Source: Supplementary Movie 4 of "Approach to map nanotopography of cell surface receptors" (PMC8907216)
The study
The authors develop a way to map receptors in three dimensions on the surface of T cells by single-molecule localization microscopy. Cells that grow in suspension must first be brought onto a glass coverslip, so the authors compare coverslip coatings, including glycine and the commonly used polycation poly-L-lysine (PLL).

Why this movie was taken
It is one of three companion movies of cell mobility on differently coated coverslips (glycine, PLL, serum); this one is PLL. Living Jurkat cells, a human T-cell line grown in suspension, were added in warm colour-free medium to a freshly coated coverslip at 37 °C, with recording started before seeding. Single panel, phase contrast, 20x objective; there is no fluorescent marker, and grey levels come from phase contrast only. Total time is stated as 15 min. The stated acquisition rate is 20 frames per second and playback 75, but these do not match the length of the file, so the interval between frames is uncertain. No clock or scale bar is visible in the frames checked.

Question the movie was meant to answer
How do Jurkat cells behave, in position and in shape, when they meet a PLL-coated coverslip?

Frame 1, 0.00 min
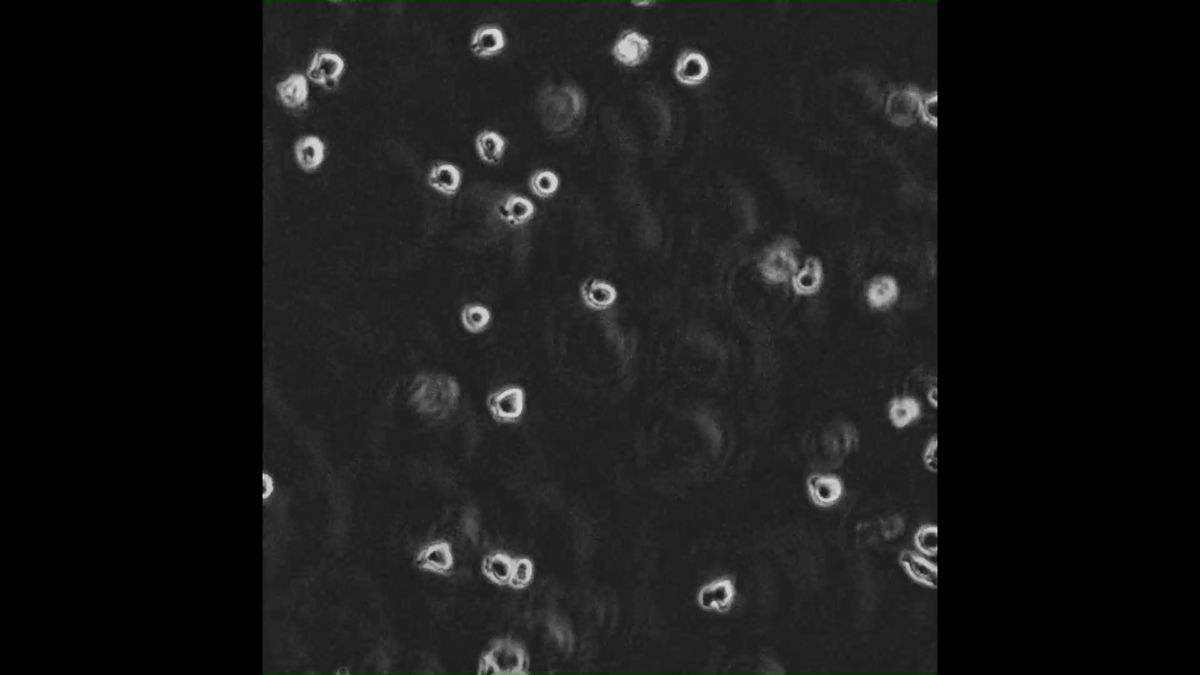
Jurkat cells are leukaemic T cells that normally live in suspension, kept roughly spherical by a contractile actin cortex under a membrane folded into microvilli. Their surface is negatively charged, largely from sialic acids and other acidic sugars of the glycocalyx. Poly-L-lysine carries many positive amines, so it should hold a cell by charge alone, without a specific integrin ligand. The movie asks whether that grip simply immobilises a cell or also makes it change shape, which matters because a flattened or remodelled membrane would no longer show the native receptor topography.

The population is now caught in the middle of settling. Several cells are still suspended above the glass, seen as faint, blurred discs and rings, while others lie at or near the coverslip in sharp focus. Most of these remain compact and thick, as their strong phase halos indicate, so they have not spread widely. They are not all smooth spheres, though: some are angular, and the one in the tight central group carries small dark lobes on one side, probably blebs or early protrusions. Jurkat cells can be irregular in suspension too, so one frame cannot show that PLL caused this, or which cells are firmly attached. Recording reportedly began before seeding, but cells are already present here.

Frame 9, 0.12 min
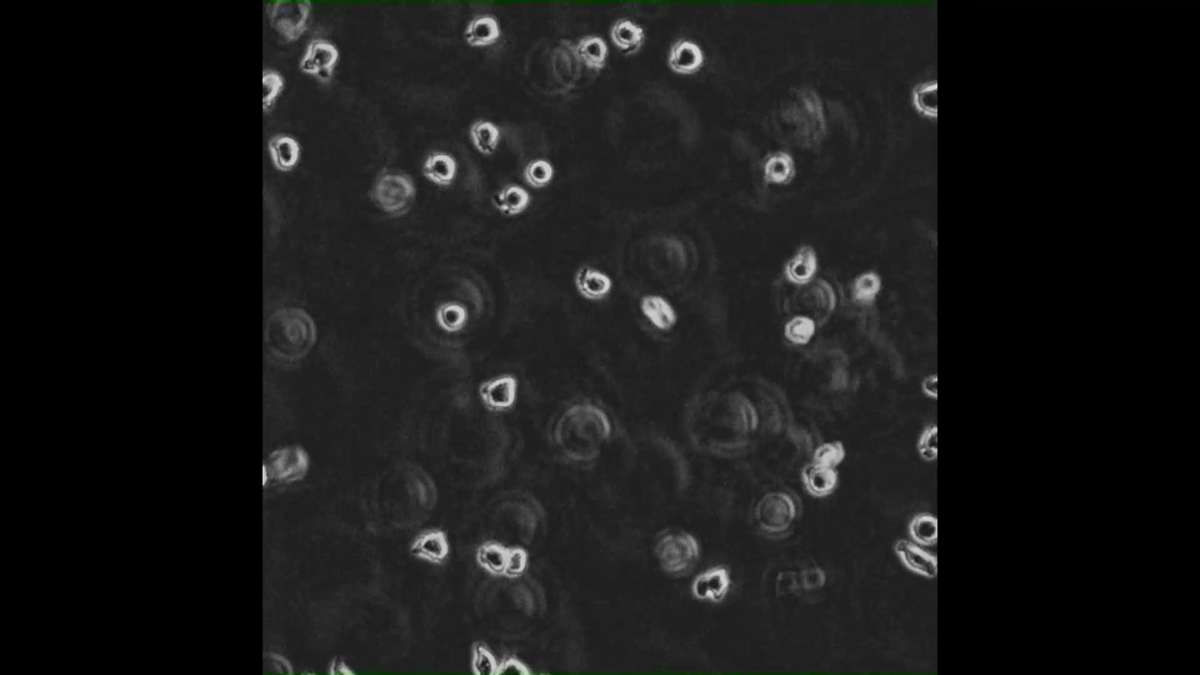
The coverslip is sorting the Jurkat cells into those it holds and those still free. Most sharply focused cells keep their spacing and outlines; their small common displacement is a shift of the whole field, not migration. PLL has probably pinned them by charge, with enough contacts to resist the fluid. A few in-focus round cells, including one left of centre and one near the left edge, slide relative to these neighbours, all in the same direction. That suggests passive drift in residual flow from seeding rather than crawling, so touching down does not always mean immediate capture.

More cells are arriving from suspension, and one near the top shows that a held cell does not stop another. A bright, blurred cell lying over an attached one slides off it downstream within a few seconds, sharpens and comes to rest on the glass just beyond, while the cell it uncovered has not moved. Others drift in near cells already settled. The angular and lobed cells hold nearly the same shapes, with no clear spreading, so anchorage is so far outpacing any remodelling of the cortex. The uncertain frame interval prevents a reliable capture rate.

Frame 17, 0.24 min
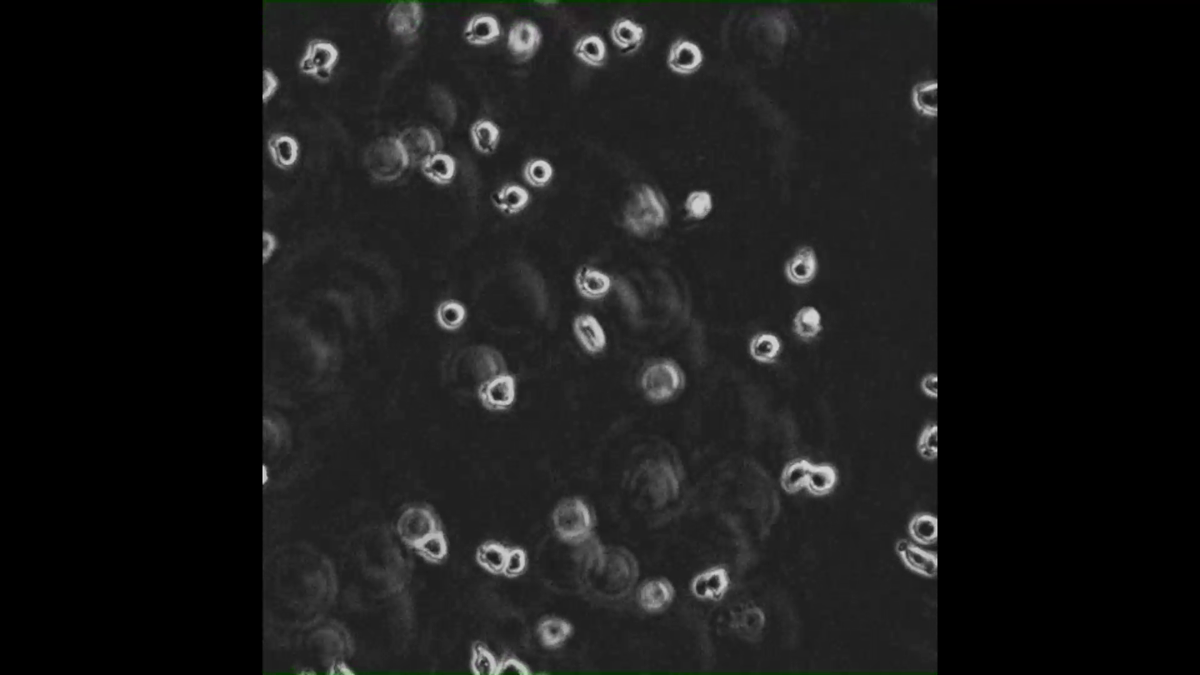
The medium is carrying suspended Jurkat cells past their captured neighbours, and the cells slow as they near the glass. The drifting cells share one direction, so they are being pushed, not crawling. Blurred cells higher up travel several times farther than those almost in focus, as expected in flow that weakens toward a wall. Drift also shortens over the interval, probably because the current is subsiding and the cells are sinking into slower fluid.

Right of centre, one cell loses its bright, out-of-focus centre, gains a sharp rim and nearly stops. Another drifts across the attached cell at lower right and comes into focus beside it. Whether it is held by PLL, by its neighbour, or both is unclear.

The settled cells do not move, though flow is still passing over them, which supports firm charge-based anchorage. They remain compact with their angles and lobes retained. A cell near the top looks slightly more angular, but a blurred cell overlapped it earlier, so this is not yet clear remodelling.

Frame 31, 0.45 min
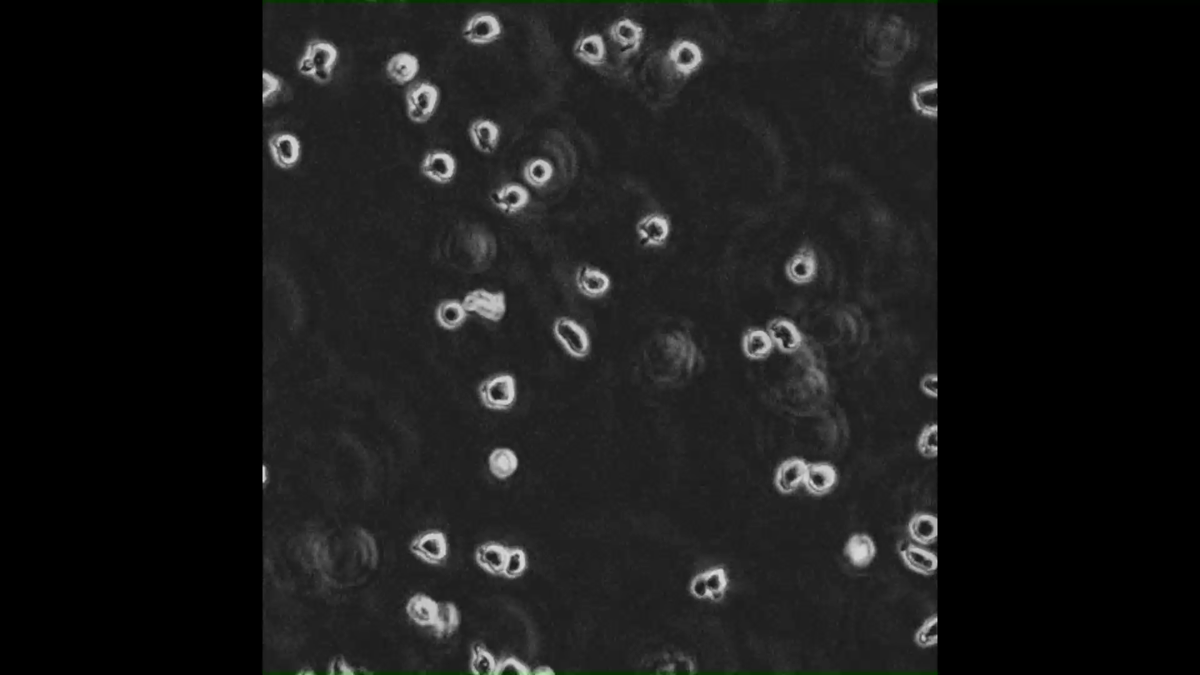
More Jurkat cells are being caught, and each capture looks like a gradual brake rather than a sudden stop. The lone bright cell above and right of centre drifts with the flow, slows, then halts as its dark interior and small side lobe come into focus. The elongated cell near the centre creeps to a stop too, and the nearly stopped cell right of centre slips slightly farther before holding. Slowing fluid near the wall contributes, but the final arrest probably reflects membrane contacts with PLL accumulating until they outweigh drag. A round cell, still bright and out of focus, keeps sliding past captured neighbours, at about half its initial speed.

One arriving cell is lumpy while still suspended, and is now beside a round attached cell. This strengthens the case that irregular shape need not come from PLL. Long-settled angular cells stay compact and show no clear spreading.

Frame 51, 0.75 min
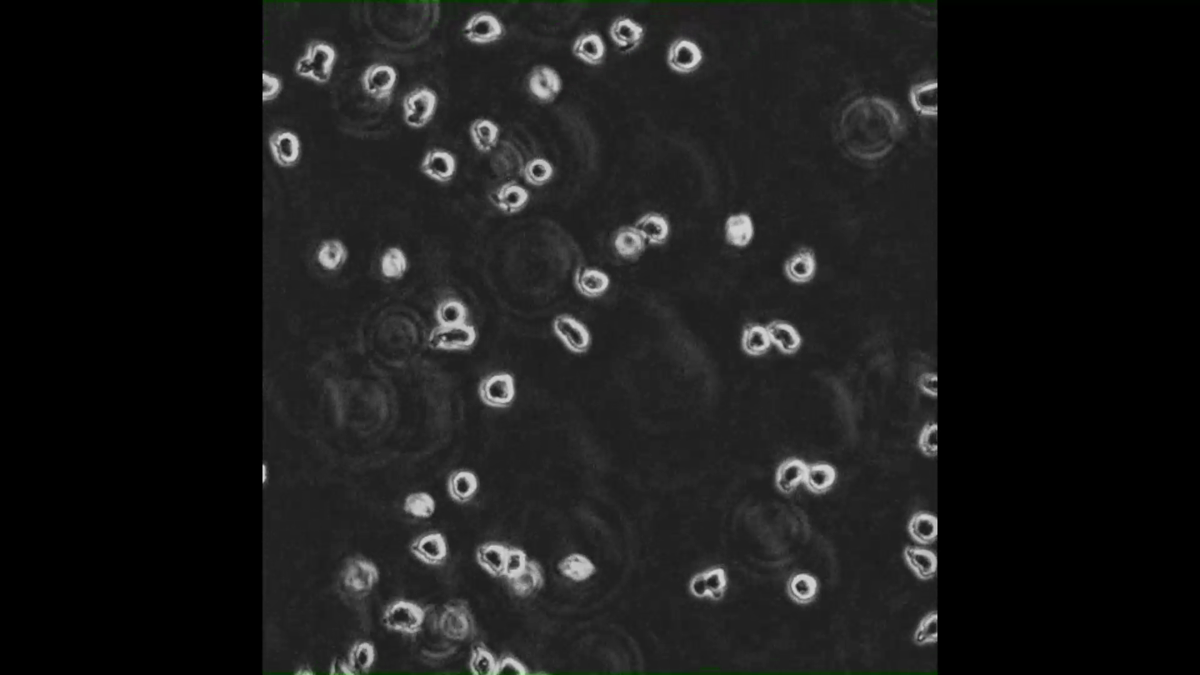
A second wave of Jurkat cells is sinking into the slower fluid near the PLL, which catches those that reach it. Two cells that were bright and above focus, one lower left of centre and one near the lower right, drift with the flow, develop sharp rims and dark interiors, then stay put. A pair arriving from the upper right travels less and less per step while sharpening, but is still moving.

Cell contact alone does not guarantee capture. The lumpy cell beside its round neighbour was not yet held: it slides across that cell and settles just below, sharp and elongated. Elsewhere, a suspended cell passes over the newly arrested one and continues downstream without dislodging it, probably at a higher level, leaving the glass as the main anchor.

Most captured cells remain compact. A bent cell at upper left and one at the right edge change outline slightly; small cortical adjustment or tilting as they settle could explain this, but neither shows clear spreading.

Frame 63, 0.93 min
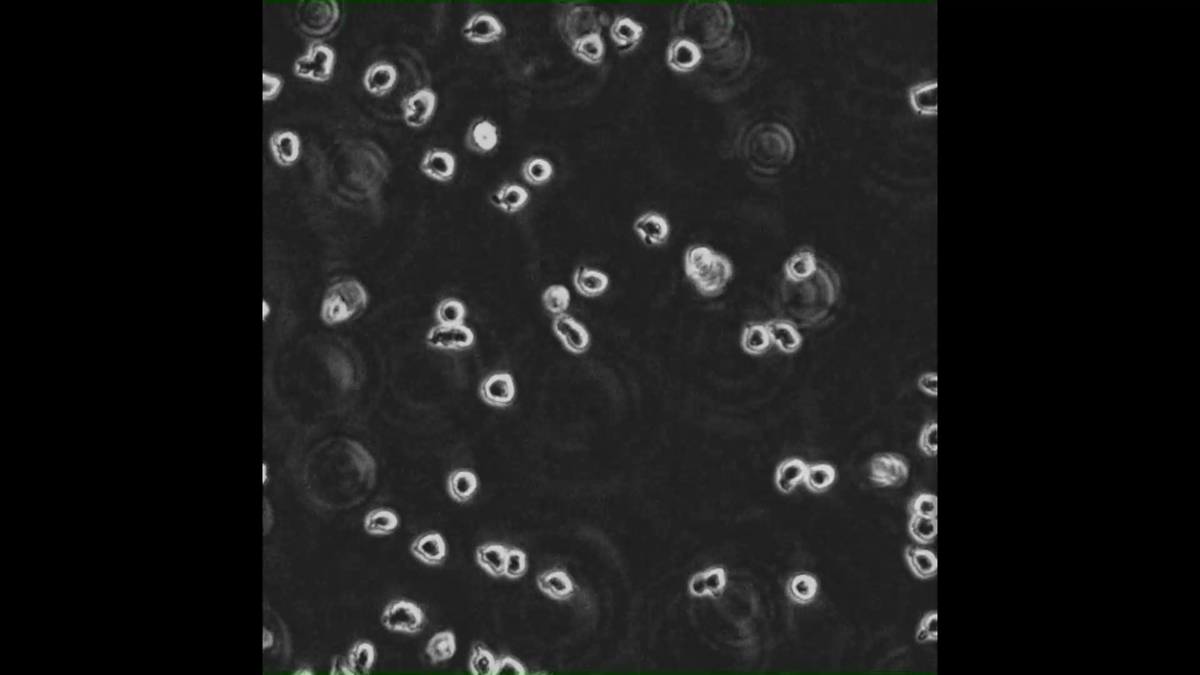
Flow keeps delivering Jurkat cells while friction and PLL contact strip away their motion near the glass. Two bright cells, one lower left of centre and one just right of the attached pair at the bottom, shorten their steps until they barely move, developing sharp rims and dark interiors. The cell right of centre also slows and sharpens, then a blurred, faster cell from higher in the medium overlaps it, so whether it is held cannot be judged here.

Two overlaps with attached cells show why proximity is a poor guide to capture. A bright cell crosses the attached cell just left of centre and keeps going, now reaching the elongated cell below it. Another, in the upper left, slows and ends directly over an attached cell; this could be weak cell-cell contact, or just slower fluid.

Attached cells visible outside these overlaps keep their places and compact outlines, so PLL still anchors them without evident spreading.

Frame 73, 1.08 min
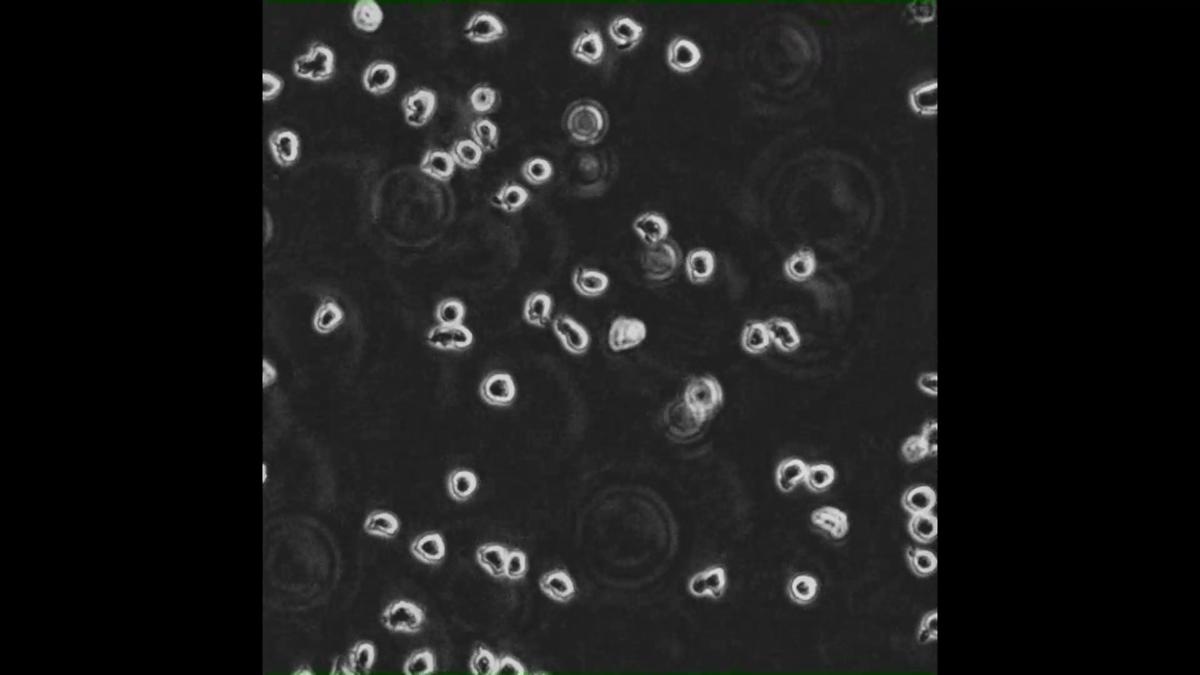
More Jurkat cells settle onto the PLL, and several overlaps now separate into a held cell and a cell moving on. Right of centre, the cell whose status was unclear sits sharp and stationary, while the faster one has travelled past it and is itself slowing. The left-hand pair parts the same way.

In the upper left, the stacked cell did not stay on top: it slid off downstream, came into focus between two attached neighbours and stopped. Contact with another cell was therefore not a stable resting place there. Glass probably supplied the final grip, though the neighbours may have blocked it. The bright cell left of centre also stops and sharpens, beside the elongated one.

Suspended cells pass over the central-right pair without shifting it. A lumpy, elongated cell near the lower pair is still drifting, again showing irregularity before arrest. Long-attached cells remain compact; the bent cell at upper left changes outline modestly, perhaps by cortical activity, without clear spreading.

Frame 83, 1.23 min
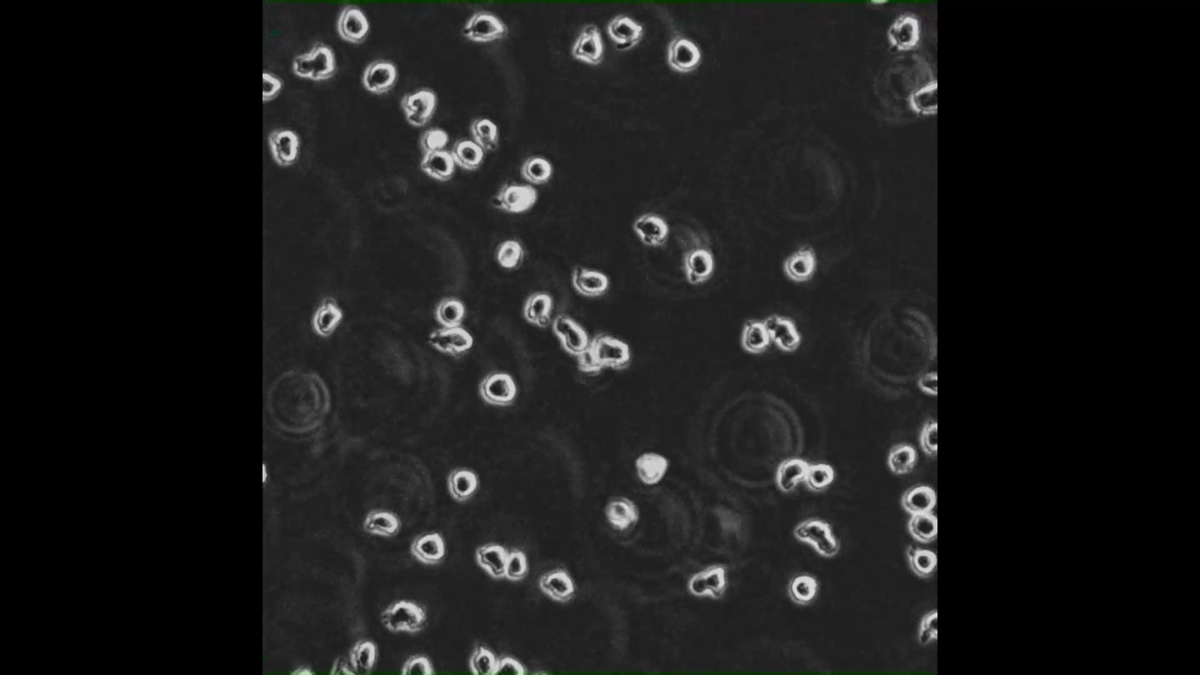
Jurkat cells keep passing from drift to capture, and the lumpy elongated cell near the lower pair now shows what capture does and does not change. It slows and sharpens, then stays put over the last part of the interval, still long and bent. It was irregular before it stopped, so PLL probably held an existing shape, although turning or settling altered its outline.

Cells at the upper left, upper right and right edge also come into sharp focus close to where they began. The two overlapping cells right of centre move apart: the leading, more blurred one travels farther, as expected higher in the flow, and then both slow sharply.

Crowding now complicates arrest. One bright cell crosses a round attached cell and lies over its neighbour, while another lodges beside the central elongated cell; neither is clearly on the glass yet. The captured cell in the left-hand pair shifts slightly and becomes more angular, consistent with tilting or cortical adjustment. Most long-held cells remain compact and fixed.

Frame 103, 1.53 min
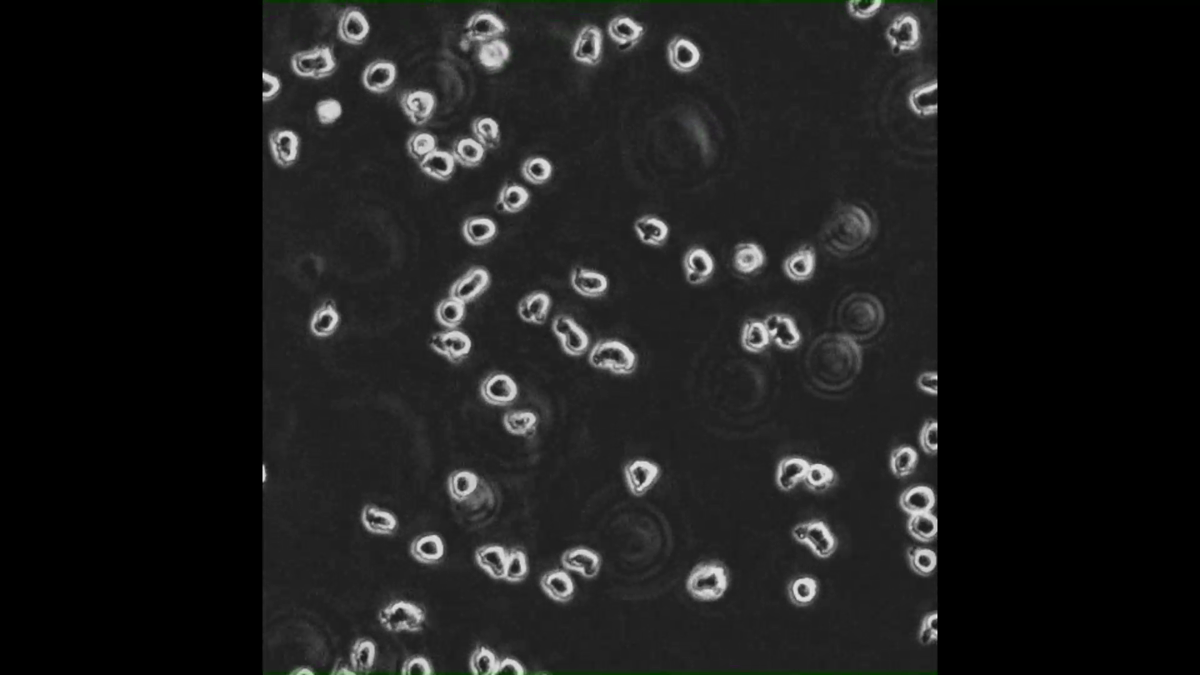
PLL continues to take Jurkat cells out of the flow, and contact with a neighbour now gives mixed results. The cell that lay against the central elongated cell slides on, slows and comes into focus below a round attached cell. The one lying over an attached cell at upper left of centre also slips off downstream and settles by itself, sharp and nearly still. But a third, already oval as it drifts in, stops against the round cell at the top of the left-hand column and stays there, and a bright cell in the upper-left group also remains beside its neighbour. These may be held by the glass, with the neighbour only blocking the way. In the upper left, another crosses an attached cell without moving it.

Capture again preserves shapes that cells bring with them: a triangular cell below the centre brakes with its corners already present. A second arrival turns bean-shaped as it settles beside a lower neighbour, which could be tilting or cortical adjustment.

One attached cell near the centre becomes longer and more arched, and stays so, once its overlapping neighbour has left. Active cortical remodelling is possible, but so is rolling onto more PLL contacts. The apparent enlargement of the two-lobed cell near the bottom follows a suspended cell drifting over it, so it is not evidence of spreading. Most attached cells remain compact.

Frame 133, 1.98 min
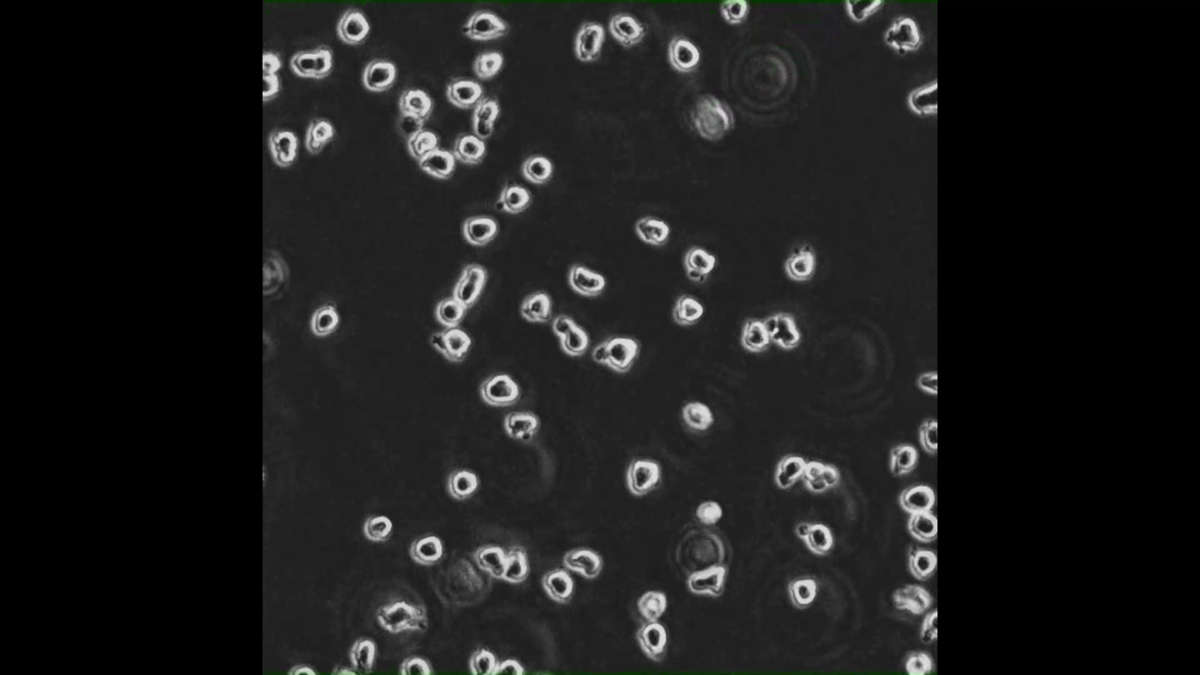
Captured Jurkat cells are now visibly reshaping, so PLL fixes their position without freezing their cortex. The arched cell near the centre, which stayed put, draws its long body into a compact one and keeps a small side lobe. The bent cell below the lower-right pair shortens similarly, and a slender cell at lower left becomes rounder. The smaller cell of that pair grows several rounded lobes, while another right of centre carries small dark knobs at its rim. These look like blebs, which in other cells form where cortical contraction drives membrane outward from a weakened cortex.

The clearest outgrowth is in the upper-left group, where within about ten seconds one attached cell puts out a dark, smooth, round lobe with almost no halo. Dilute contents would look like this, so it is probably a large bleb filled mainly with fluid; local membrane damage is another possibility. PLL need not be the trigger of any of these changes, and tilting on the glass could explain some of the rounding. None of these cells spreads.

Capture continues: one drifting cell brakes below the lobed cell right of centre and sharpens. Another crosses the central-right pair, then slows sharply alone. At the bottom, the overlapping cell moves off and settles, uncovering an unenlarged, bow-tie-shaped neighbour.

